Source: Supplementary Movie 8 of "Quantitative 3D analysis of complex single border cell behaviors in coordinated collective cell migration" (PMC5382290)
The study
The authors film border cell clusters migrating between nurse cells in live, isolated Drosophila egg chambers, and build software to segment and track each nucleus and cell in 3D. A cluster is a central pair of polar cells surrounded by border cells. The clusters are wild type, with histone-RFP marking nuclei and PH-GFP marking cell membranes.

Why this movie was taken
It is one of the example reconstructions used with a measure of how the arrangement of cells in the cluster changes over time. It is a computer reconstruction, not raw fluorescence. Each coloured body is a segmented nucleus, one colour per cell; polar cell nuclei are grey. The yellow line is the polar axis, through the centres of the two polar cells; the pale grey sheet is the plane perpendicular to it. The two insets with green and black dots joined by lines are not explained; they probably show nuclear centres and the cluster centre from two views. The label gives time point number; stacks were taken every 1 to 1.5 min. No scale bar.

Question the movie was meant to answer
How do the nuclei move, relative to each other and to the polar axis, as the cluster migrates?

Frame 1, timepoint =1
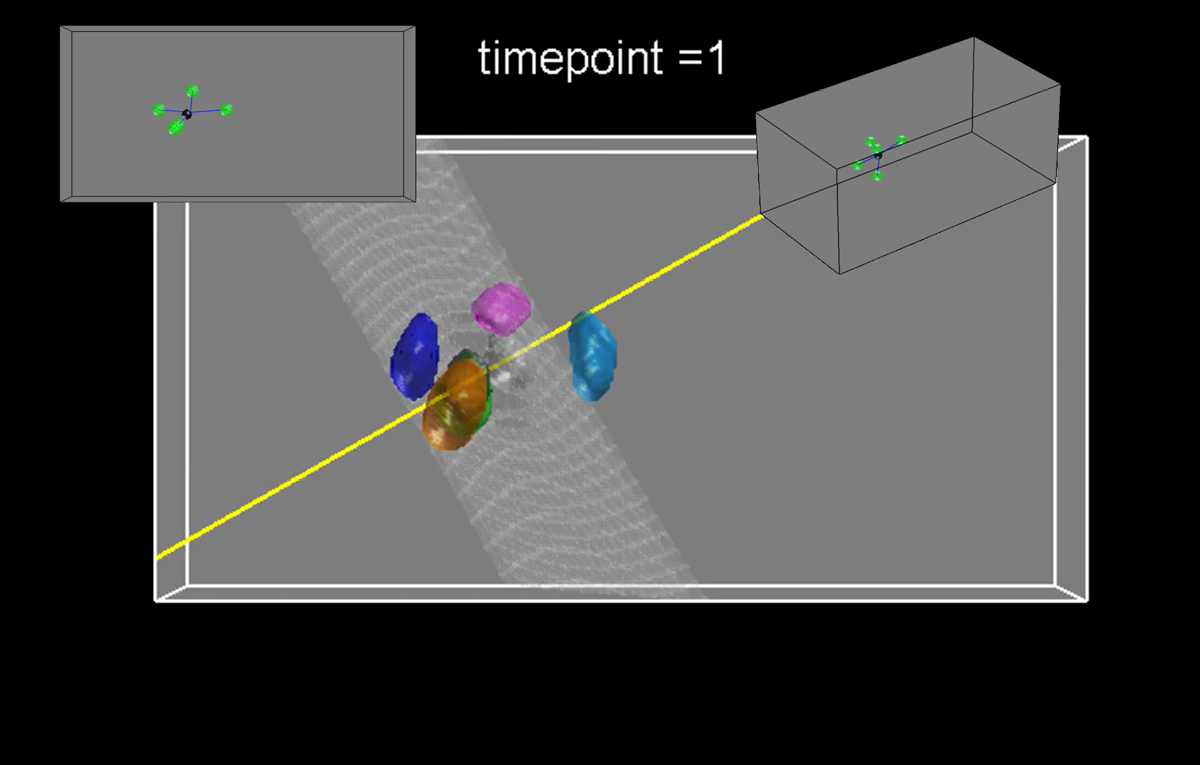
The border cell cluster is a small team of follicle cells that carries two non-motile polar cells between the giant nurse cells to the oocyte. In other work, polar cells secrete the cytokine Unpaired, which activates JAK/STAT in neighbouring cells and makes them motile. Guidance ligands from the germline (PVF1 and EGF-like factors) then act through PVR and EGFR to bias Rac-driven protrusion toward the front, while E-cadherin provides grip on nurse cells and holds the cluster together. Cells can exchange the lead position, so the cluster can travel while its members rearrange. This reconstruction tests that by following each histone-RFP nucleus against the axis through the polar pair, separating tumbling of the whole cluster from cells changing places around its core.

At the start, five border cell nuclei surround the faint polar nuclei. The arrangement is uneven: one nucleus stands apart beyond one end of the polar pair, while three gather toward the other end, two of them overlapping in this view, and the fifth sits to the side of the core. Most nuclei are elongated, perhaps because the cells are squeezed between nurse cells. The gaps between nuclei are filled by unrendered cytoplasm, so they do not mean the cells are detached. One time point cannot reveal which cell leads.

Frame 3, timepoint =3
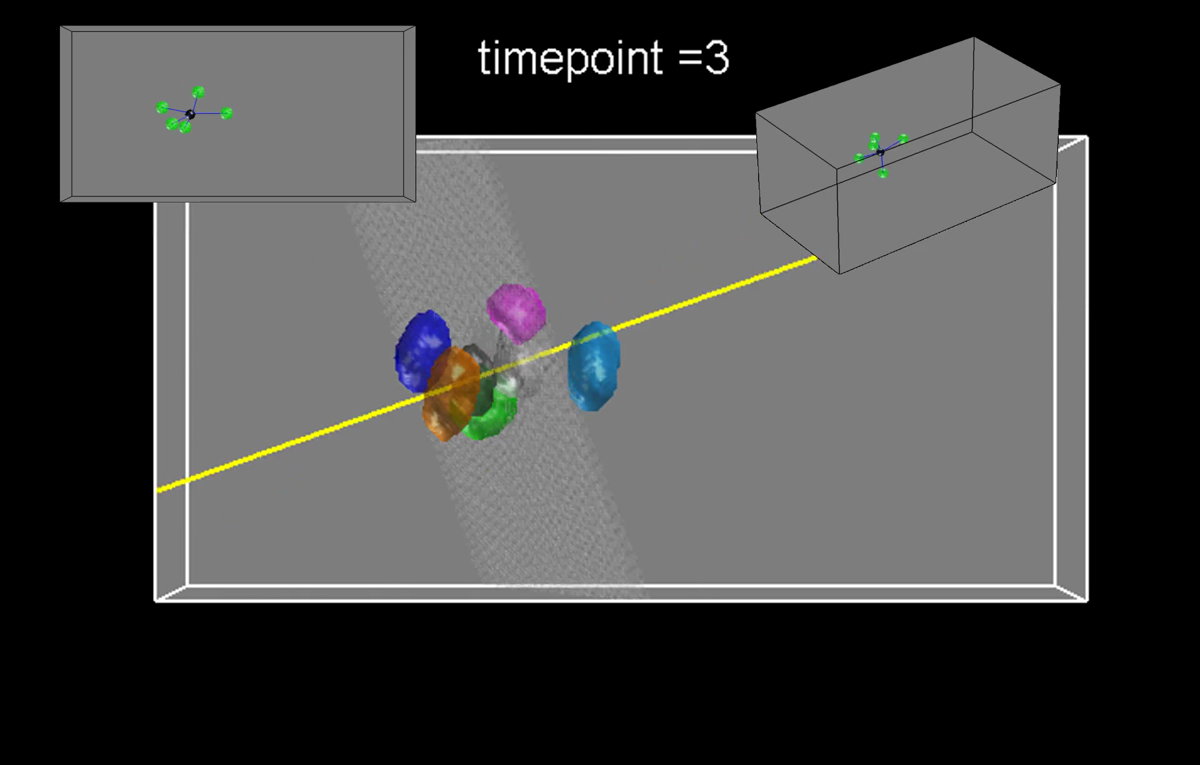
The border cells are making small local adjustments around the polar pair rather than turning as one rigid body. Over roughly 2 to 3 minutes, the nucleus that was largely hidden behind its neighbour comes into view on the side nearer the polar cells, while the nucleus across the axis edges toward that same neighbour. The lone nucleus keeps its place at the far end, and all five border cells hold their order, so there is no exchange of position yet.

The polar axis first steepens slightly, then swings back further the other way, without a matching rotation of the border nuclei. The polar cells may be rocking inside their border cell shell, pushed by neighbours whose protrusions and contractions shift. However, their nuclei lie close together, so small segmentation errors would tilt the axis too. The cluster centre barely advances, so net migration cannot be judged yet. Nuclear shifts this small may also be nuclei moving within cells that keep their contacts.

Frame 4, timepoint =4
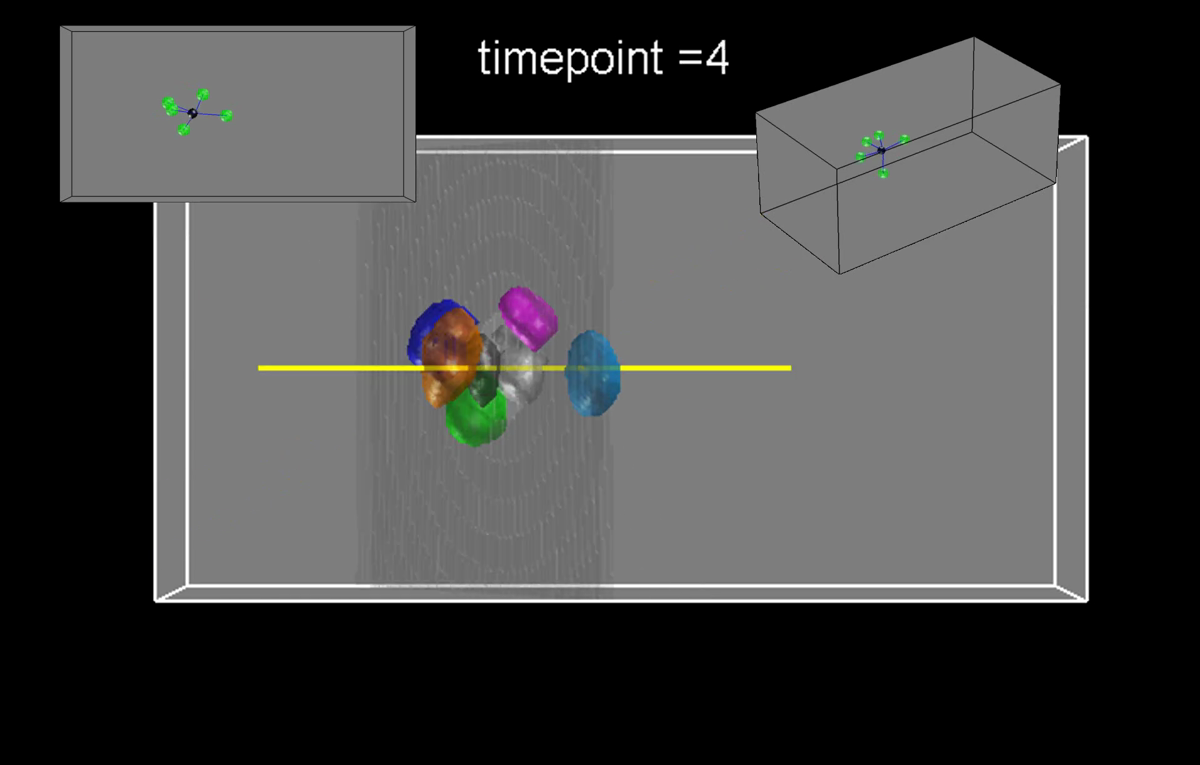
The cluster now appears to turn partly as a unit. Over about 1 to 1.5 minutes the polar axis swings by roughly 20 degrees, continuing its previous direction, and the border cell nuclei shift around the core in the same sense. That makes a real turn of the polar pair more likely than the segmentation error considered earlier, although the tilt toward or away from the viewer also changes.

The turn is uneven. In the crowded group, one nucleus leaves the neighbour it overlapped below the axis and crosses to overlap the one above, uncovering the first, while the lone nucleus at the far end barely moves. The second view keeps the newly overlapping pair apart, so they lie at different depths.

Probably one or more cells pull on nurse cell surfaces off-centre, and E-cadherin contacts pass that torque to the polar cells, while neighbours slip or nuclei move within their cells. The cluster centre hardly advances, so this is mostly reorientation.

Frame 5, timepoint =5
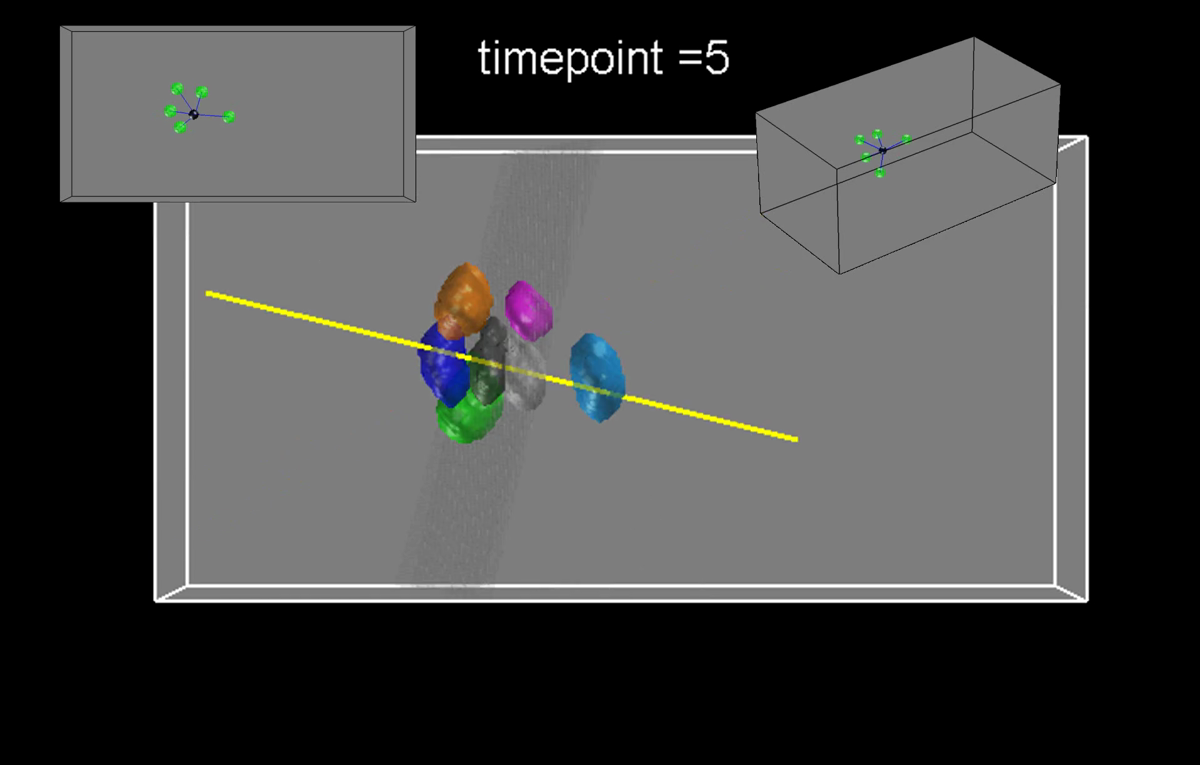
Two border cells on the crowded side of the cluster pivot past each other, one in front and one behind. The nucleus that had crossed to overlap the one above keeps going and ends up beyond it, close to the side nucleus. Its former overlapping partner slips the other way, onto the axis line, and now sits between it and the lower nucleus. The two stay each other's nearest neighbours, about 1.2 nuclear widths apart in depth and view combined; the new neighbour is the side nucleus, whose spacing from the crossing nucleus falls from about 1.6 to 1.1 widths.

The polar axis turns about another 14 degrees in the same sense and lies flatter to the view. The side and lone nuclei barely move and the partner moves against this turn, so tumbling of the whole cluster explains little of the step. The cells probably slide by remodelling E-cadherin contacts, though nuclei shifting within their cells could contribute. Swapped tracking labels are less likely, because the crossing nucleus stays nearer the viewer than its partner and both depths change smoothly. The cluster centre hardly moves, so the rearrangement is not yet producing visible advance.

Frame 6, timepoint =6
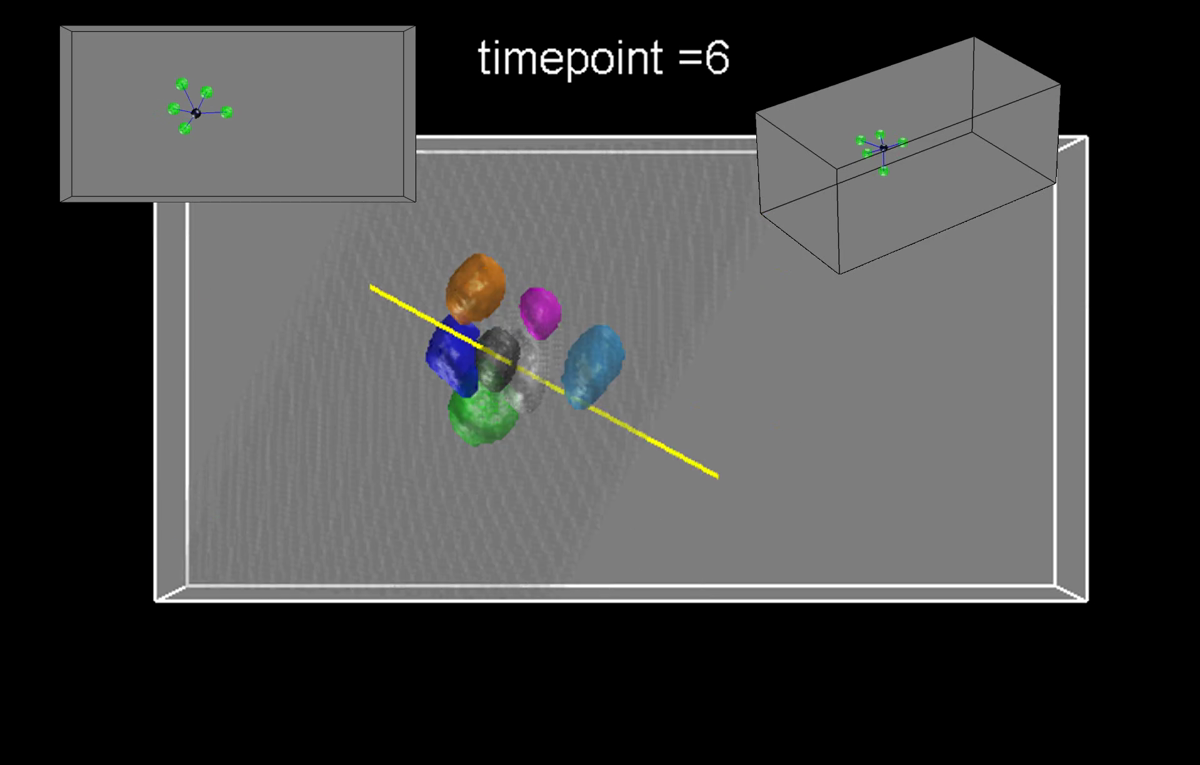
The polar pair now tips steeply in depth inside a border cell shell that barely follows. The polar axis turns about another 15 degrees in the view, apparently in the same sense, but it also looks about a third shorter, and the perpendicular plane opens from near edge-on to broad. The five border nuclei keep their order and shift by only a fraction of a nuclear width in both inset views, so this is not tumbling of the whole cluster.

Probably neighbouring cells push unevenly on the polar cells, making the core rock. However, the darker polar nucleus is now segmented shorter and rounder, and with poorer depth resolution that alone could move its centre and exaggerate the tilt.

The two border cells that appeared to change places keep their new arrangement, although this does not exclude swapped labels. The lone nucleus swings its long axis and draws slightly inward, perhaps because its cell is being reshaped. The cluster centre edges toward that cell, too little to call migration.

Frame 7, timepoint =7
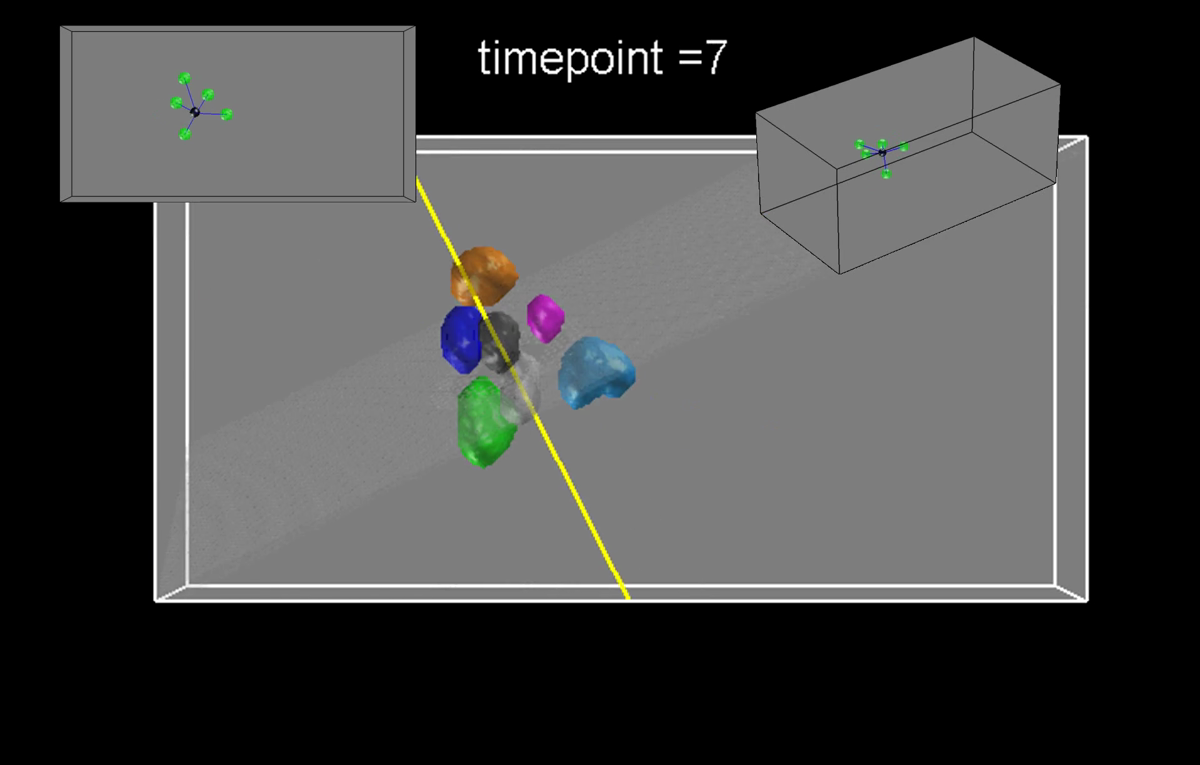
The polar pair makes its largest turn yet, about 35 degrees in the view and apparently in the same sense as before, while its border cell shell follows only partly. The nuclei above the core and on the crowded side shift slightly with the turn, but the lower nucleus moves away from it, and all five keep their order. The core is therefore rotating within a lagging shell.

Neighbours seem to move together. One polar nucleus rises with the crowded-side nucleus beside it, while the other sinks with the lower nucleus, opening a gap between those two border nuclei. E-cadherin contacts probably transmit these opposing pulls to the polar cells.

The axis now looks longer and its plane narrower, so much of the depth tilt reverses; the steep tip noted previously was brief and may have been partly segmentation error. The lower nucleus elongates and the lone one becomes broad and notched, perhaps from squeezing, though segmentation could do this too. The cluster centre hardly moves.

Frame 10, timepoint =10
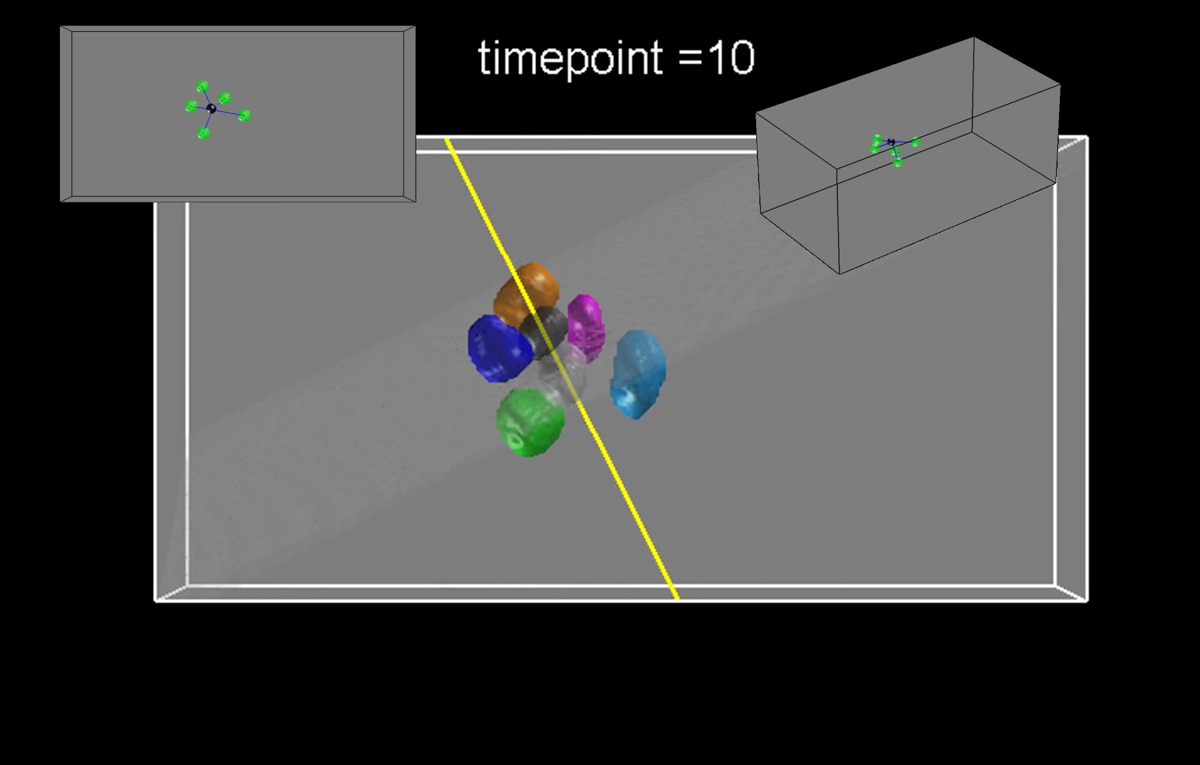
The border cell cluster now travels, and its follower nuclei roll as it goes. Over about 3 to 4.5 minutes all five border nuclei and the polar pair shift roughly two-thirds of a nuclear width toward the lone nucleus's side, and the cluster centre moves with them. The advance is staggered: the lone and side nuclei move first while the trailing nuclei lag, then the trailing ones catch up in a larger final step. Uniform sample drift explains this less well, though the surrounding tissue is not rendered.

The lone cell is therefore probably the leader. It may pull on nurse cells through Rac-driven protrusion and E-cadherin grip, with followers brought along by cell contacts and rear contraction; none of these is visible here.

The polar axis keeps its direction in this view, but the shell does not hold still around it. Comparing the two inset views, the crowded-side and lower nuclei come toward the viewer while the upper and side nuclei recede, a roll of very roughly 20 degrees about the line toward the leader, mostly in the final step. Off-centre pulling by followers could produce it. The upper nucleus also moves closer to the core and the lower one rounds up.

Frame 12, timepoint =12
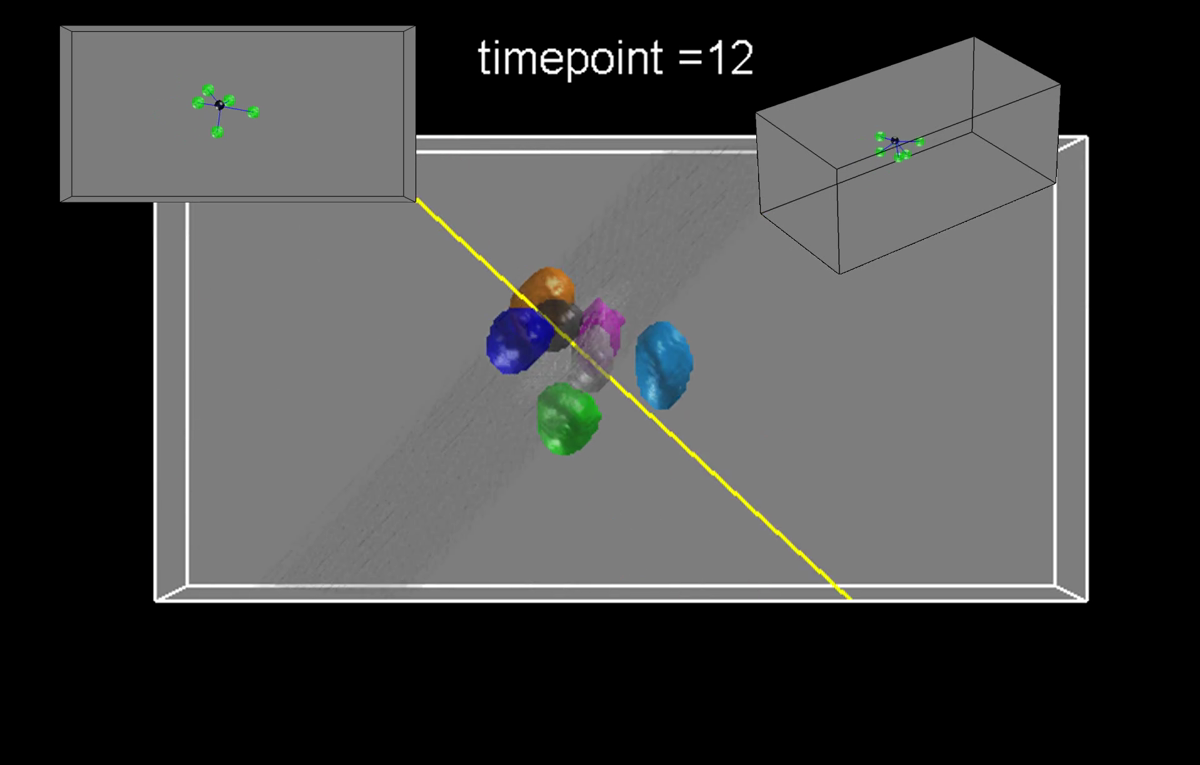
The border cell cluster keeps advancing toward the lone cell's side while both its core and its shell turn. The cluster centre moves about a third of a nuclear width. The lower nucleus shifts most, roughly half its width, and the lone nucleus also outpaces the upper and crowded-side nuclei at the back, which fits its probable role as leader.

The follower nuclei roll about another 16 degrees around the line toward the leader, in the same sense as before: the lower nucleus comes toward the viewer while the side nucleus sinks behind the polar pair. The shell therefore turns largely as a unit around the leader's line, without a clear neighbour exchange.

The polar axis swings about 20 degrees, mostly in the first time step and apparently opposite to its earlier turn, which brings it closer to the direction of travel. The perpendicular plane narrows and then reopens, suggesting that the depth tilt passes through level and may reverse. The polar nucleus nearer the leader moves about twice as far as its partner; probably E-cadherin contacts with advancing neighbours drag that end forward.

The side nucleus becomes jagged late on, behind this polar nucleus in the view. Squeezing is possible, but such an abrupt change more likely reflects segmentation error.

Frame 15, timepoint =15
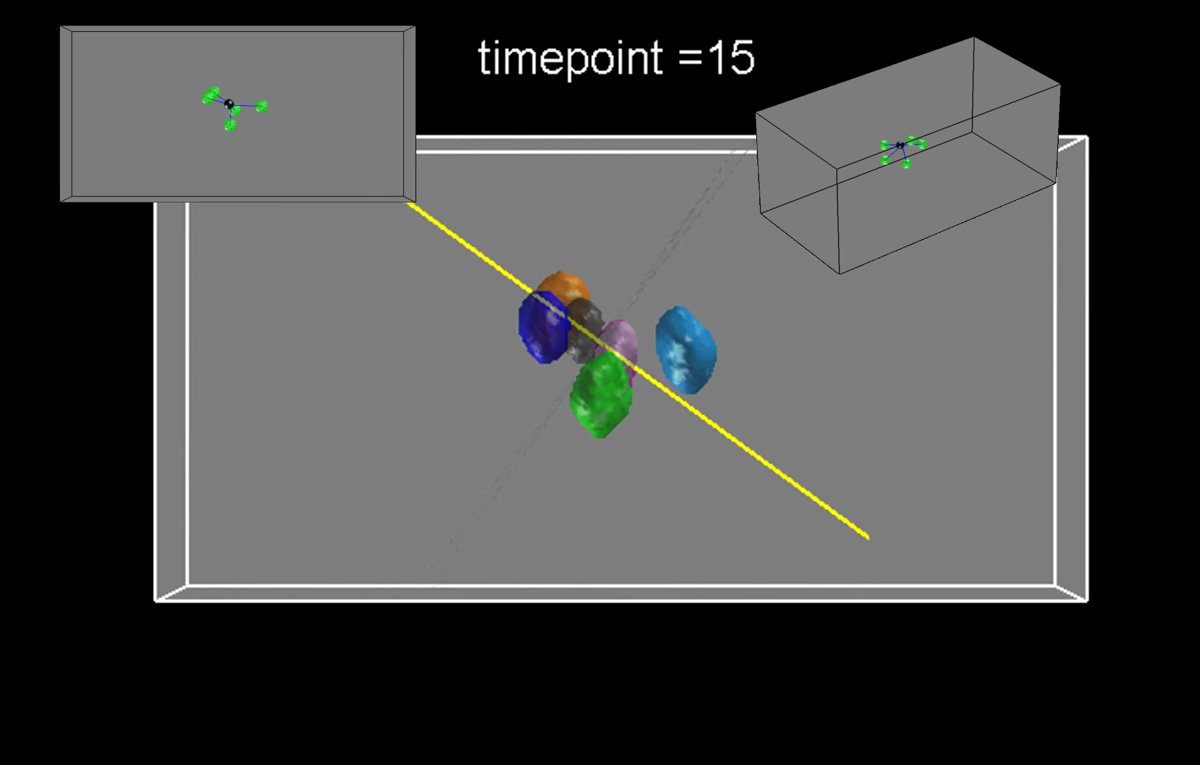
The shell of followers now rolls strongly around the line toward the leader while the cluster keeps advancing. Combining the two inset views, the nuclei turn about 35 degrees in the same sense as before, and one rigid turn accounts for most of their relative motion. The side nucleus, already behind the core, drops late in the interval to the axis line, almost hidden by the leading polar nucleus and the lower nucleus. At the same time the lower nucleus swings nearly a nuclear width toward the viewer and up, the upper nucleus recedes, and the crowded-side nucleus rises and moves back. The four moves fit one rotation better than a single cell sliding past the core, although the side nucleus's irregular outline adds uncertainty.

The cluster centre moves about 0.4 nuclear widths toward the lone cell's side. The lower nucleus again travels farthest and the upper one lags. The shell looks narrower across the travel direction, but its mean radius, depth included, hardly changes, so it is turning rather than being squeezed. The lone nucleus lies near the roll's axis and stays foremost, but no longer outpaces most followers.

The polar axis swings about 10 degrees further toward the travel direction, then partly rebounds. Its plane ends nearly edge-on, so the pair now lies almost level in depth.

